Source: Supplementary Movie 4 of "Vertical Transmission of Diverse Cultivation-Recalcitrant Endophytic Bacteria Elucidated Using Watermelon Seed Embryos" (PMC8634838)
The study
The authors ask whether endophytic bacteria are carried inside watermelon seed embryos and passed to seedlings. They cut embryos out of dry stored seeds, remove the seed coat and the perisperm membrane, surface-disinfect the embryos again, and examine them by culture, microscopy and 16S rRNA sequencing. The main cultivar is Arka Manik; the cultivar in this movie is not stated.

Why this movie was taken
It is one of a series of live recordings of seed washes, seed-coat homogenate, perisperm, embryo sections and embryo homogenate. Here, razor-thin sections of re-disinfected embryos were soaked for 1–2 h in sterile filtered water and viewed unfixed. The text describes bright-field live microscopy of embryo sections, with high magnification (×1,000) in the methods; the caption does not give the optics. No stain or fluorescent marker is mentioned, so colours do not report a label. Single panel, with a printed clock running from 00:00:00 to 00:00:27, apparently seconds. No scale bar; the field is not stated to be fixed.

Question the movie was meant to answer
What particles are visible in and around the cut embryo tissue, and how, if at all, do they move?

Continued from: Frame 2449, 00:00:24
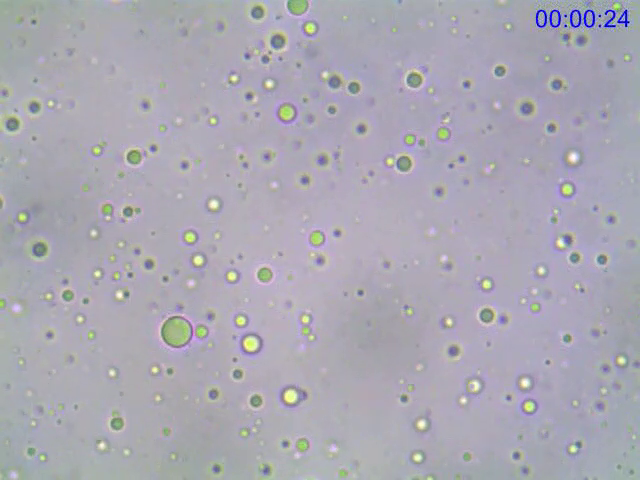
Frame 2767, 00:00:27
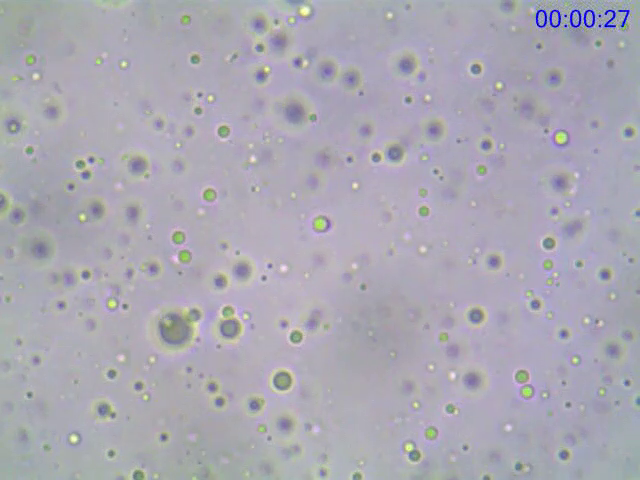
The spilled reserves keep jittering and clustering loosely without fusing. Focus shifts slightly, swings back past the larger globules by about 25 s, then stays steadier to the end. The small body beside the largest globule works part-way around its rim, by very roughly 30 to 40 degrees, while staying close to contact and while that globule barely moves. A bright spot also crosses the large globule's face, from its centre to its upper edge, so another small body probably wanders above or below it. Another small body closes on a mid-sized globule and stays beside it as that globule drifts toward the largest. Coated oil or protein bodies could adhere weakly this way, though some contact may be overlap in depth.

Two neighbouring bodies start with opposite contrast and are both sharp by the end, one having come from dark blur and the other from bright. A shared focus shift alone would not readily explain this, so they probably drift in depth independently, as Brownian motion predicts.

Mean-square displacement rises in proportion to time, and for most bodies falls with size, as in passive diffusion. If that jitter is purely thermal in water, its size implies that the largest globule is about 4 µm across and the commonest small bodies roughly 0.5–2 µm. No sustained run is recognisable. The movie shows abundant stored material lying free beside cut cells, but cannot establish whether the smallest specks include bacteria.

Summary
Watermelon cotyledon cells are known to store oil bodies and protein bodies that feed the seedling. Here razor-cut, rehydrated cells hold some of their reserves while other material, probably also reserves, already lies in the water. From 0 to 10 s, a cell beside a branched wall junction keeps a packed group of globules, which fade and return only as focus moves. Fine granules in its tip jitter but stay caged, moving about a third as far as free specks in the same time. I see no swelling, digestion or fusion. Release itself was not seen and must be inferred.

From about 10 s the stage carries the view into open water, crowded with mostly round bodies of graded size. In pauses near 12, 13, 14 and 15–17 s, large globules barely shift while small ones jitter in differing directions. Their mean-square displacement rises in proportion to time, and in the pauses measured by size falls roughly as one over diameter, as passive diffusion predicts. If purely thermal, the jitter implies globules of about 4 µm, both packed and free, and common small bodies of roughly 0.5–2 µm. Focus then travels through the suspension from 17 to 24 s. By 27 s it is steadier, with several bodies close together but unmerged.

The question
Partly. The movie shows large globules inside cut cells, fine granules near walls, irregular clumps, and many free round bodies (0, 9 and 27 s). Most are probably oil or protein bodies. When stage and focus are steady (0–2 s and about 10, 12, 13, 14 and 25–27 s), the small ones show Brownian-like jitter and some clusters tumble; no sustained, independently directed run is recognisable. In the pauses tested, near 13, 14 and 26–27 s, swimmers holding a course at about 10 µm/s or more for half a second would have stood out. Parallel dashes at 12 and 14 s are stage-motion blur, not rods or swimming. The movie does not settle whether bacteria are among the smallest specks. Nonmotile cells or rare, slow swimmers could be missed, and refocusing prevents long tracking. In earlier banana work, the same research group treated Brownian-like jitter as a possible sign of bacteria (PMC4038436); here free reserve-like bodies of many sizes jitter in the same passive way, so jitter alone is not diagnostic.

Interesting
1. Globules touch without merging, and one looks flattened (9–10 s). Intact surface coats, such as oleosin, could resist fusion. At about 4 µm the globules exceed typical oil bodies (0.2–2.5 µm in rapeseed, PMC3639247), so they may be protein bodies or drops already merged before filming. I am fairly confident of non-fusion over seconds, but unsure of the coat. Test with a neutral-lipid dye, a protein stain and oleosin antibody, then watch whether protease treatment causes merging.

2. Larger free globules crowd one part of the water's depth (20–24 s). Buoyant oil would rise and protein bodies sink, so this might identify them. Confidence is low to moderate, because sorting is loose and focus direction unknown. Test with calibrated focal stacks over time, inverted chambers and density gradients.

3. Small bodies accompany larger globules and slide around their rims (12–13 s and 24–27 s), and a touching pair turns together at 15 s. This could mean weak adhesion between reserve bodies, bacteria on their surfaces, or chance overlap in depth. Confidence in real attachment is moderate for the turning pair and low for the rim bodies. Test by tracking pairs in three dimensions, varying salt and pH, and labelling with lipid dye and bacterial 16S FISH, with killed-cell and filtered-water controls.

